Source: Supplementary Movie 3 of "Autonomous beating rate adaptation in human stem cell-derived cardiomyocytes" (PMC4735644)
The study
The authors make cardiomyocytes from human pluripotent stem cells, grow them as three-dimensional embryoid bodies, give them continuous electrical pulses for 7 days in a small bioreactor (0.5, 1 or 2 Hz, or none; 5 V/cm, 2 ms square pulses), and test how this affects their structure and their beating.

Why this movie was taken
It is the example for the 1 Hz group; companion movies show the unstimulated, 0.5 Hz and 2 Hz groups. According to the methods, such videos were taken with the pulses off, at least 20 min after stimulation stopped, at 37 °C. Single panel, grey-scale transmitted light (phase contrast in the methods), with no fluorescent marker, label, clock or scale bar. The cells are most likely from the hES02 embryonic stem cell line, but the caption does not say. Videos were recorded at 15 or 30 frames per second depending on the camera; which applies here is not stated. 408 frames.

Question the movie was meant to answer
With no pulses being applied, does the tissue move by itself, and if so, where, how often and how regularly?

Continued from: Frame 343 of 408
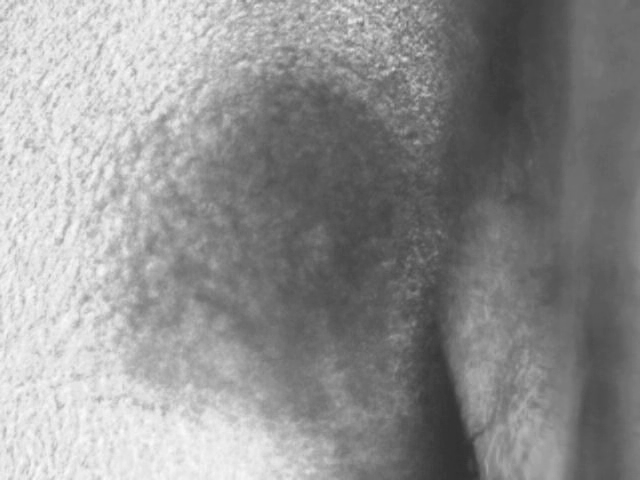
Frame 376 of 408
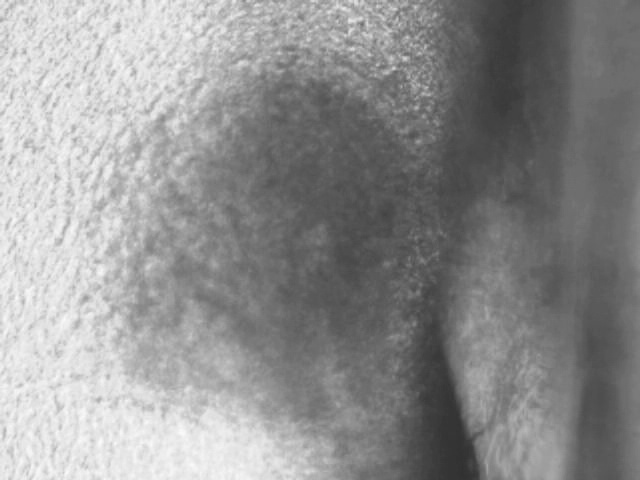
The embryoid body completes its recoil from the sixth beat and returns to a diastole-like rest. Only slight settling remains between frames 343 and 349. The core's pale patch, the flank's texture and the lower-flank fold then hold their places until about frame 373, with no aftercontraction.

From frame 374 the outgrown sheet and the mound's lower margin are drawn slightly away from the core, as they were near frames 117 and 188. The core neither darkens nor tightens with this tug, so it is not an established onset of the main beat; a contracting area beyond the field is again the likely source. Whether it excites the mound this time cannot yet be told.

The muscle has again relaxed to the same resting position, so six beats have left no visible build-up of residual shortening, consistent with adequate calcium removal and elastic recoil each time.

About 47 frames have passed since the sixth onset (1.6 s at 30 frames per second, 3.1 s at 15), still less than any completed cycle. A short cycle would bring the seventh beat near frames 383 to 387, a long one near 396 to 400, both before the movie ends.

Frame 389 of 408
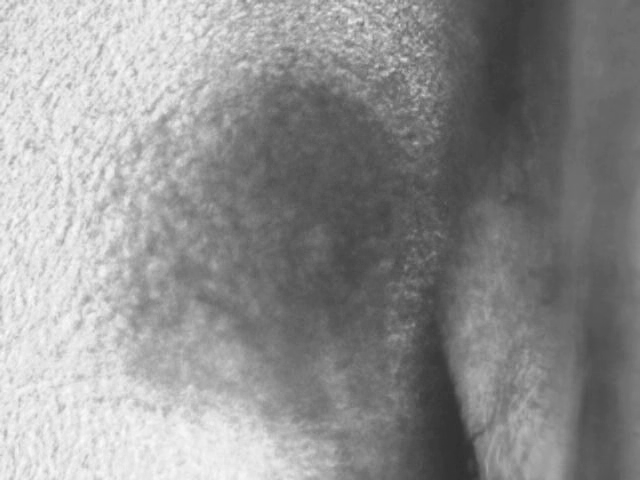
The embryoid body fires its seventh beat well before either window I predicted, ending its shortest cycle so far. The upper dome starts to move between frames 376 and 377, the core is clearly darkening by 378 and is most compact around 380 to 383. By 389 the pale patch has re-emerged and the flank has mostly spread back.

This cycle lasts about 48 frames (1.6 s at 30 frames per second, 3.2 s at 15), still slower than 1 Hz. The last three cycles average about 53 frames against about 64 for the first three, so the pacemaker may be speeding up unevenly, perhaps through faster diastolic depolarisation or earlier calcium release. The beat also starts only two to three frames after the small tug from outside the field, as the first beat did, so that area might sometimes trigger the mound. Yet the tugs near frames 117 and 188 excited nothing, and chance overlap is possible.

Core and flank shorten as much as before, and in the same order, suggesting that excitability and releasable calcium had recovered despite the shorter pause. Streaks above the neighbouring lobe tighten again as its tip is pulled towards the mound; its base stays fixed.

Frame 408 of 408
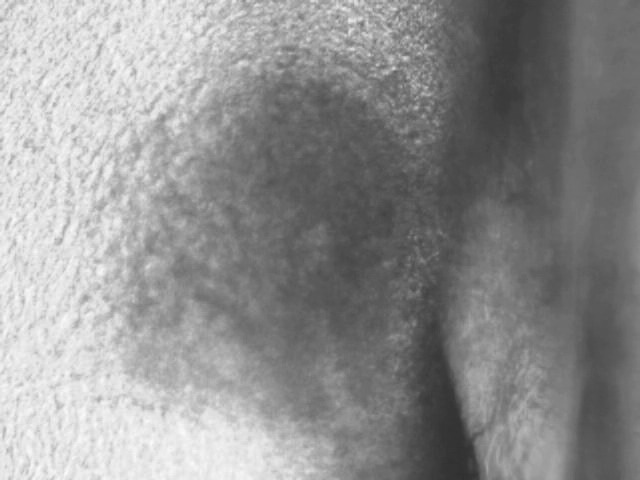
The embryoid body finishes relaxing from its seventh beat and ends the movie at rest. The flank and the mound's lower margin settle slightly in the first frames, then the pale patch and lower-flank fold stay put with no aftercontraction. The short preceding cycle therefore left no visible residual shortening, consistent with adequate calcium removal and elastic recoil.

Only about 31 frames have passed since the seventh onset, too few to tell whether the last short cycle was a lasting acceleration or one early beat.

Overall, with pulses reportedly off, the mound's core, flank and surrounding sheet contract together seven times, pulling the neighbouring lobe's tip along while its base stays still. The six cycles range from about 48 to 70 frames and average about 59 (0.51 Hz at 30 frames per second, 0.26 Hz at 15). Variable pacemaker firing probably drives a consistently coupled muscle, slower than its 1 Hz training. Small tugs away from the core, seen alone near frames 117 and 188, suggest a second contracting area beyond the field. Whether training shaped this rhythm needs the unstimulated comparison.

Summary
Pacemaker-like cardiomyocytes in the embryoid body probably depolarise by themselves, through HCN current (PMC8245366) and calcium release acting on the sodium-calcium exchanger (PMC6042741). Gap junctions would then spread each action potential through the muscle, where calcium lets myosin pull on actin. No voltage, calcium or cell-type marker was imaged, so this mechanism comes from other work.

The mound contracted seven times, with onsets near frames 24, 80, 151, 217, 271, 329 and 377. Each time its core darkened, its flank was drawn inward and the outgrown sheet moved towards it right to the edge of the field. Each beat shortened in about five frames (0.17 s at 30 frames per second, 0.33 s at 15) and mostly recoiled within seven to ten, returning to about the same resting position. The six cycles lasted about 56, 70, 66, 54, 58 and 48 frames and averaged 59 (2.0 or 3.9 s), slower than the 1 Hz training. The muscle was thus near rest for most of each cycle. The movie lasts 13.6 or 27 s, depending on frame rate.

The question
The movie answers partly. The tissue clearly moves repeatedly, and the methods' statement that pulses were off makes this movement spontaneous; the uneven intervals support that. The upper dome and core move first and the lower flank and sheet about one frame later, in the same order in all seven beats (peaks near 30, 86, 155, 222, 275, 333 and 382). The neighbouring lobe's tip is pulled along while its base stays still, so it shows no clear twitch of its own. The rhythm is recurrent but moderately irregular, varying by about 14% around an average of 0.51 Hz at 30 frames per second or 0.26 Hz at 15. The unknown frame rate leaves the absolute rate open, seven beats describe regularity poorly, and motion does not locate the pacemaker. In the companion movies, the 0.5 Hz and 2 Hz bodies beat every 30 to 32 and 26 to 28 frames, and the unstimulated body's main part every 13 to 14. This body is therefore slower per frame and less regular, but one body per group cannot show an effect of training.

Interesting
First, intervals vary while the twitch keeps its size and spatial order. One site firing at a variable rate fits this better than several distant sites taking turns; confidence is moderate. The seventh twitch is as large as the others despite the shortest preceding cycle, so releasable calcium probably recovers well within this range. Voltage imaging over longer recordings would locate the site. HCN or ryanodine-receptor blockers would test the mechanism; the HCN blocker ivabradine alters beat-rate variability in human stem-cell-derived cardiomyocytes (PMC6773847).

Second, near frames 117 and 188, between beats, the sheet and the mound's lower margin are tugged slightly away from the core, about a tenth as far as in a beat. Similar tugs begin just before the first and seventh beats and overlap the recoil of some others. A second contracting area beyond the field, with its own rhythm, would explain this. Confidence is high that the tissue moves, moderate about the source, and low about whether that area ever triggers the mound, since the two isolated tugs excited nothing. A wider field with calcium imaging would decide. The unstimulated movie also shows two parts beating at different rates.

Third, streaks above the neighbouring lobe tighten with each beat as its tip is stretched. Connecting tissue may transmit force without excitation, while the sheet and outer flank may shorten themselves, since the sheet in places moves further than the flank. Confidence is moderate about passive pulling of the lobe and low about active shortening of the sheet. Calcium imaging with troponin and connexin-43 staining, or cutting the connection, would distinguish these.

